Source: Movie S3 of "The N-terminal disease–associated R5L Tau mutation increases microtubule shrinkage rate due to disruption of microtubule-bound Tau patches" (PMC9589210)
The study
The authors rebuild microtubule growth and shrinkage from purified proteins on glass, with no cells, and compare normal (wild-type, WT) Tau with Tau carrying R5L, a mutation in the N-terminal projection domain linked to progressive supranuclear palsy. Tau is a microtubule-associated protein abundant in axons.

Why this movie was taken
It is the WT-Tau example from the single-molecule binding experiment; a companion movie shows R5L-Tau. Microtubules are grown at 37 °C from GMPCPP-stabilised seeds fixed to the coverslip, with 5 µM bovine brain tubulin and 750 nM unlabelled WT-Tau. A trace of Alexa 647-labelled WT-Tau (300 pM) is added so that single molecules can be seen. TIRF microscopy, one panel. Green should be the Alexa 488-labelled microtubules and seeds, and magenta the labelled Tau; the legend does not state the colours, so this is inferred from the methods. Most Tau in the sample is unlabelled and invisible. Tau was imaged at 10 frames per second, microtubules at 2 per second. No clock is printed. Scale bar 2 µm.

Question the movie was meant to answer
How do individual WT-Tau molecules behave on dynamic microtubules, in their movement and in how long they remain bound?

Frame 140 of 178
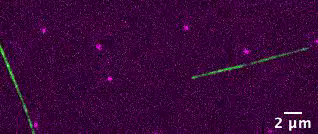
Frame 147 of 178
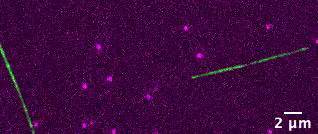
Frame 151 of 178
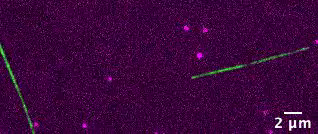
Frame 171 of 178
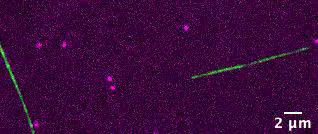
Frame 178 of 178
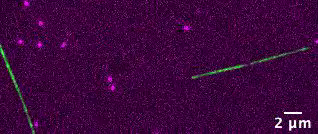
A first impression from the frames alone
Possible fast one-dimensional excursion of a single Tau before release. Notes: a spot shifts about 0.4 µm between frames, then the signal stretches over more than 1 µm of lattice, brightest at its far end, and is gone at 171. Inference: if it is one molecule and frames are 0.1 s apart, the first step alone suggests a diffusion coefficient near 0.8 µm²/s, and the spread suggests more. Movement that speeds up just before loss could mean repeats letting go stepwise, leaving a loosely held molecule. Two or three close landings could look the same, and another faint patch about 2 µm away in 170 makes that plausible.

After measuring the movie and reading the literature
Several Tau landings more likely than one speeding
What looked like one Tau molecule racing along a microtubule just before letting go is more likely two or more labelled Tau molecules caught in the same video frame, and too few molecules can be followed here to test whether Tau speeds up before it leaves.

The test this idea needs, step size against time before release over many molecules, cannot be run well here. Most binding events last one frame. Leaving this event out, the last step is longer than the earlier ones in 4 of 5 WT-Tau tracks (p = 0.12) and in 1 of 5 R5L-Tau tracks. My earlier pooled result (5 of 11) hid that split. A doubling would be found only about 37% of the time, so general speed-up before release is untested, not disproved.

Tau holds microtubules through several weak contacts, so a molecule letting go contact by contact might slide faster at the end. The first reader described one possible case, and the pixels are as described. On the edge microtubule a spot moves from 6.11 to 5.72 µm between frames 168 and 169. In 170 light covers about 2 µm, brightest at the far end, with two fainter patches beyond, and the stretch is gone in 171.

For this one event, a single molecule is the weaker reading. The whole microtubule in 170 carries 2.4 to 2.8 times the light of a static spot, in at least three places, and Tau is labelled at one cysteine. The stretch alone holds 1.6 to 1.9, against 0.6 a frame earlier. It fits three point spots, in red and blue separately. One of them sits where the frame 169 spot was, at similar brightness, and a spot of about one dye is new 0.7 µm away on the other side. A stayer and a newcomer fit that better than a jump.

Several measurements weaken this. Other compact spots on the same microtubule are as bright, and frame 60 has more total light than frame 170. A one-dye smear in frame 110 also fits better with two spots, so fitted spots are not a molecule count. A chance position match has odds of about one in six. Smears as wide with one dye's light occur elsewhere (right microtubule, frame 5), so width does not exclude one mover. And finding three separate places lit in one frame is uncommon, about 0.14 such frames expected.

The 0.39 µm shift, if one molecule made it, is ordinary: the paper's 0.68 µm²/s (Fig. 6B) gives such a step in about 30% of intervals. Timing comes from the Methods. The movie has 178 frames where 30 s at 10 per second would give 300, so the true interval is not certain.

Seen: a shift, then a bright, broken stretch. Untested: which molecules made it, and why. The supplementary kymographs (Fig. S5) could not be displayed.

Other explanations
A. One molecule speeding up, then released; about 10%. For: step, stretch, loss; last-step growth in 4 of 5 other WT tracks; its spread ratio (2.3) is the largest of 11 tracks. Light spread this widely with about one dye's brightness exists elsewhere (S3 right microtubule, frame 5: 21 px, 2772). Against: stretch light of 1.6-1.9 units against 0.6 in 169; old position still occupied; separate patches need other molecules. At 0.68 µm²/s such a smear has probability 0.0002, but at that rate even the frame 110 smear has only 0.004, so this simulation is not decisive.
B. An ordinary step from 168 to 169, then other arrivals; about 45%, a version of the best explanation. A step of 0.38 µm or more is expected in 30% of intervals at 0.68 µm²/s. Against: both frames are near half brightness, which two partial-exposure visitors also explain (about 30%).
C. A small multi-dye Tau particle breaking up or sweeping along; about 10%. For: clustering in one frame and other bright compact spots on this microtubule. Against: glass spots rarely exceed one unit.
D. Display, compression, saturation or microtubule bending; about 5%. Against: both colours agree, no saturated pixels in 168-169 and one in 170, baseline not clipped. Bending cannot be tested: the green picture is equally correlated at lags of 2 to 120 frames and may be one still image.

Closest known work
Nearest: PMC9589210 (opened, source). Same molecules and assay; its WT diffusion coefficient already accounts for a 0.39 µm step. What is left is the order of steps before release, which this movie cannot settle.
PMC9205779 (opened, passages): fast kiss-and-hop of tau in living cells, with mean dwell about 60 ms for the cleaved form and movements of several hundred nm between sites. Same brief contacts and long steps; differs in being in cells, and those passages do not order steps by time before release. The original kiss-and-hop paper it cites was not opened.
PMC5902456 (opened, passages): tau dwell constant 1.9 s on microtubules in vitro; dwell only.
PMC10863257: abstract only.

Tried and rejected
Speed-up test: my first version pooled WT and R5L and included this event (5 of 11, p = 0.90). That hid a split, so I reran it separately without the event: WT 4 of 5, median last step 0.13 against 0.01 µm, p = 0.12; R5L 1 of 5, 0.09 against 0.20 µm, p = 0.62. Linking at 7, 9 and 14 px gives the same. With 10 tracks a doubled last step would be found only 37% of the time, so "no speed-up" cannot be claimed. Most events (54 of 76) last one frame and cannot be tested.
Exposure-blur simulation: kept, but not decisive (see rival A).
Five-frame imaging cycle: single-frame spots by phase 24/18/12/13/16, no clear cycle.
Saturation, repeated frames: excluded.
Green-channel bending control: not possible. First tracing script failed, rerun in a check.

